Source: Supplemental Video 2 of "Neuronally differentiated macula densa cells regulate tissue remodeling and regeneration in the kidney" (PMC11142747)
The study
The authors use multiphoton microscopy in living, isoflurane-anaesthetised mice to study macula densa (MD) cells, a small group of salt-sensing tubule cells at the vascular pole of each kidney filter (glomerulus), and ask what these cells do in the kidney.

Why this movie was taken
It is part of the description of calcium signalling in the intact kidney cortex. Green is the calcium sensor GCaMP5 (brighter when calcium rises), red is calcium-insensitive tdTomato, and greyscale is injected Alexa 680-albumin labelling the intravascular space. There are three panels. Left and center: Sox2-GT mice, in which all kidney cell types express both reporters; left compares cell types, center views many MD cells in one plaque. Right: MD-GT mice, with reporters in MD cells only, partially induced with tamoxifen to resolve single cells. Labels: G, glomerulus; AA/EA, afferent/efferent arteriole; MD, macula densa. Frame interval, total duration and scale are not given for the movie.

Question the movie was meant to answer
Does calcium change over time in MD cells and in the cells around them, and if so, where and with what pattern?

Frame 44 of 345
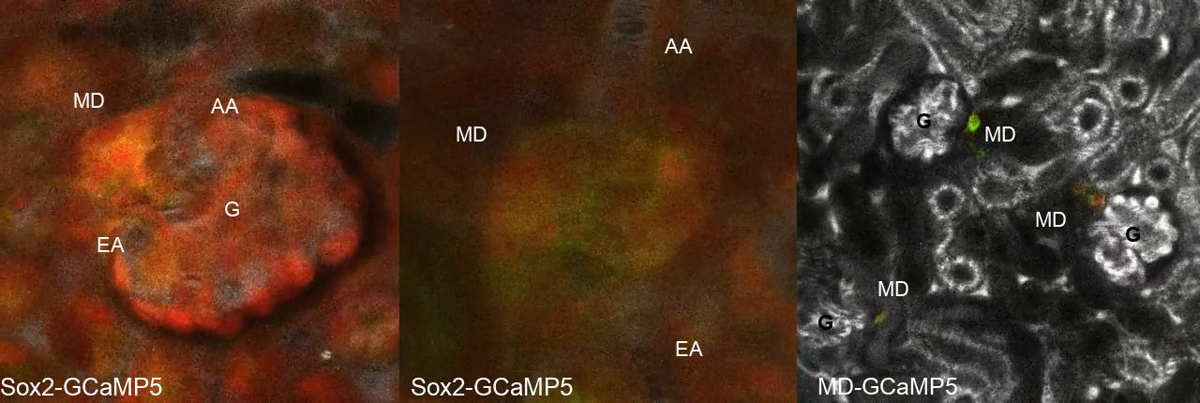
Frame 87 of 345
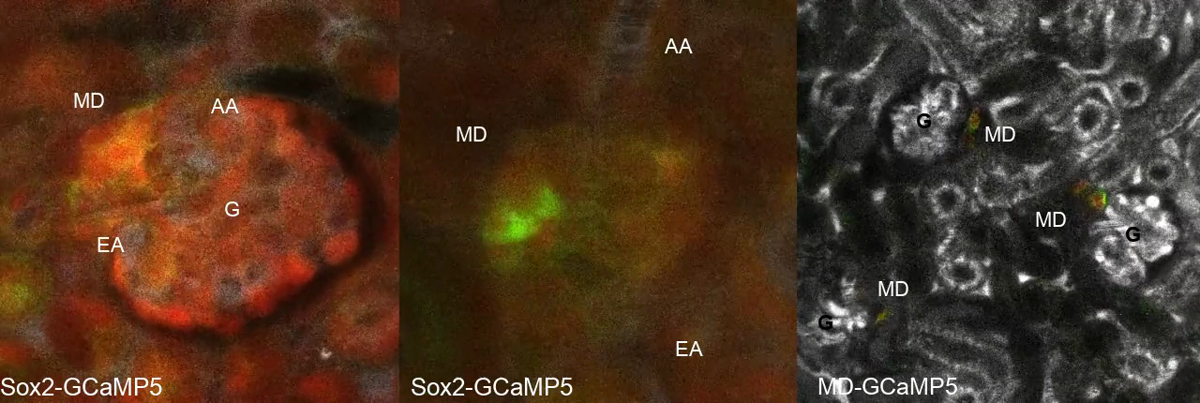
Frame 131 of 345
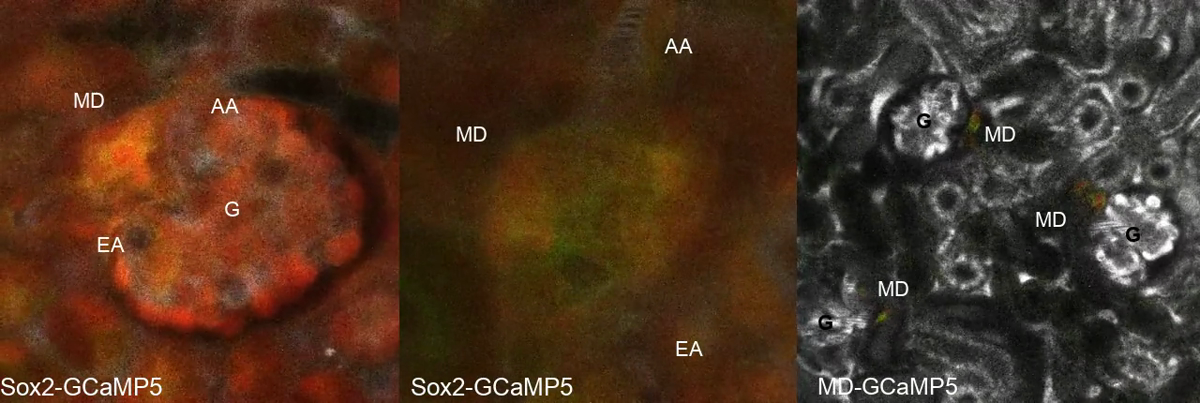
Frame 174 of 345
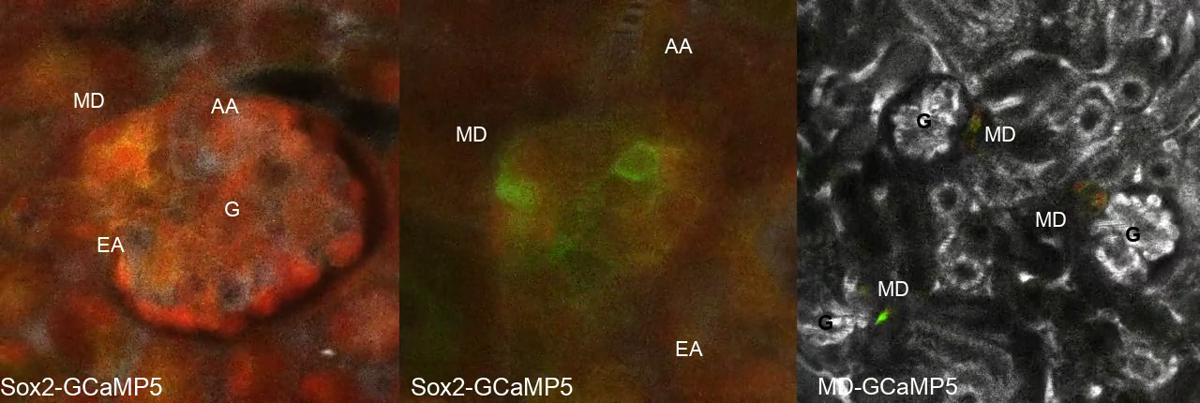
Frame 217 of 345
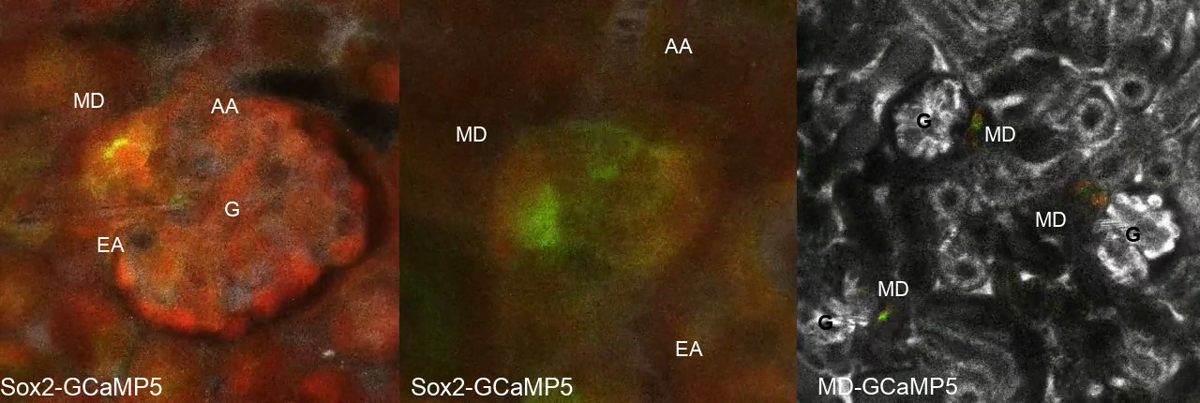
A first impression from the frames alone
A capillary-facing edge compartment fires without the cell body, with the neighbouring arc following. Seen: GCaMP5 brightens as a narrow crescent on the side touching the glomerular capillaries (sampled frames 10, 87, 118, 276) while the tdTomato-rich body stays low. My frame-level notes logged edge then arc, one to four frames apart, at 36-37, 115-119, 237-241, 275-277 and 331-332. Full-body flares (about 67, 105, 141, 179, 255, 342) fall at other times, so the edge is not just the first stage of a body transient. Inference: an MD basal domain facing the vessels may have its own calcium trigger and relay to a neighbour. A flattened second MD cell, partly out of plane, would look the same.

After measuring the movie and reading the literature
Vessel-side calcium crescent flashes before neighbouring macula densa cell
In one group of salt-sensing cells in a living mouse kidney, a thin strip on the capillary side flashed with calcium nine times without a new flash of the cell it borders, and all seven main flashes of a neighbouring cell came just after the strip brightened; whether the strip is part of the first cell or of another cell cannot be settled from this movie.

The test that would decide this, volumetric imaging of singly labelled cells, cannot be run on this movie. Cell identity and cause are therefore untested, and everything below concerns one cell group in one animal.

Macula densa (MD) cells sit between tubule fluid and glomerular vessels, so it matters whether their vessel side can signal alone. The first reader saw a thin calcium crescent on the capillary side of one labelled MD cell, its body dark, and a neighbouring arc brightening just after.

That observation holds. After removing duplicate frames and correcting drift I count nine crescent events without a new body event, 60-96 grey levels over noise of 5. Two overlap a declining body signal, and four are one unique frame wide at half height. Motion and focus do not explain the set. The crescent reaches half-rise before the arc in seven of seven main arc events, by 0.9-4.1 unique frames. Automatic detection over five thresholds agrees (p=0.0035), and the body and two other cells fail the same event test. Correlating whole traces is weaker (p=0.04-0.06). Three of nine crescents had no arc event. Twice the upper-left cell rose slightly before the crescent, so a shared driver remains possible.

Whose crescent is it? Its outer border lies 0.88 px beyond the body's (nine events against six, p=0.005), and in arc events green runs over the body into a ring that looks like another cell. Against that, the crescent position brightens in all six body flares, at a steady half of the body signal in four. That fits shared cytoplasm as well as blur. I lean 60% to another cell or a process of the arc cell, and give 30% to a compartment of the body cell.

There is no clear repeat. The two other MD-GT groups show none, one ambiguous cell tip apart; a left-panel crescent is probably a neighbour; Supplemental Video 1 has no calcium signal.

The source paper reports laterally propagating MD responses and describes basal processes, but its ROIs cover whole cell bodies or plaques and its connectivity map has no lags. What is left as new is the partial, capillary-side event and its order before a neighbour. I found no print report, in a search of open-access titles and abstracts. The more interesting version, a vessel-facing process starting transients that enter its own soma, I put at 25%.

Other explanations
1. Basal compartment of the body cell with its own trigger (first reader), about 30%. For: edge brightens in 6/6 body flares at a steady ratio, hugs the body within one pixel, and MD cells have basal processes. Against: border offset (p=0.005), low ratio in 1/6 flares, continuity with the arc.
2. Rim of cytoplasm around a nucleus, so a whole-cell event looks like a crescent, under 5%: the same body lights its lower and left cytoplasm in flares at 67, 105, 141 but not in edge events.
3. Motion, refocus, plasma bleed-through or compression, about 5% for the set: frame shift and correlation are ordinary. Less safely excluded for the one-frame-wide events, especially 60.
4. For the order only: edge and arc driven by a third cell or shared signal with different delays. Not excluded; the upper-left cell leads the edge slightly in 2/7.
5. For the order only: chance. Unlikely by event tests (p=0.0035-0.007), but trace cross-correlation is borderline (p=0.04-0.06).

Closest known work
Nearest: PMC11142747 (source; passages and Figures 2, 6 opened). Same: this video, lateral calcium spread between MD cells, basal processes. Left as new: a capillary-side partial event (9 events) and its order before a neighbour (7/7), in one cell group.
PMC11142728 (commentary, passages opened): plaque-confined calcium and basal processes; no partial-cell events.
PMC12365647 (passages opened): MD processes (maculapodia) into mesangium and around arterioles, citing Gyarmati 2021, which I did not open; lists a 2006 paper on the calcium wave of tubuloglomerular feedback, also not opened; no process calcium in the passages read.
PMC12695021 (passages opened): renin cells at 526 ms per frame, whole-body ROIs; different cell type.
PMC11089000 (abstract only, not opened): astrocyte process-to-soma calcium; similar kind, other cell.

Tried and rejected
Fixed ROIs (drift moves the rim). NMF gave a slow rim component mixing drift with signal. Arc-ROI peaks at 198 and 263 were excluded from the seven as spill from the left and upper-left cells; automatic detection at thresholds of 25-30 also gives seven, lower thresholds 9-10. My earlier argument from the weak edge at 342 was downgraded: once normalised to the body it is 0.31 against about 0.5, in one flare of six. The per-frame border test (p=0.001) was replaced by one value per event (p=0.005). Intermediate timing of the bridge was dropped as evidence. Left-panel crescent rejected as a repeat: all cells are labelled and the reference ring differs between 109 and 266. Tail-before-body at 103-104 and 177 not pursued: two events. Frames were not converted to seconds because the movie's own step is not given.

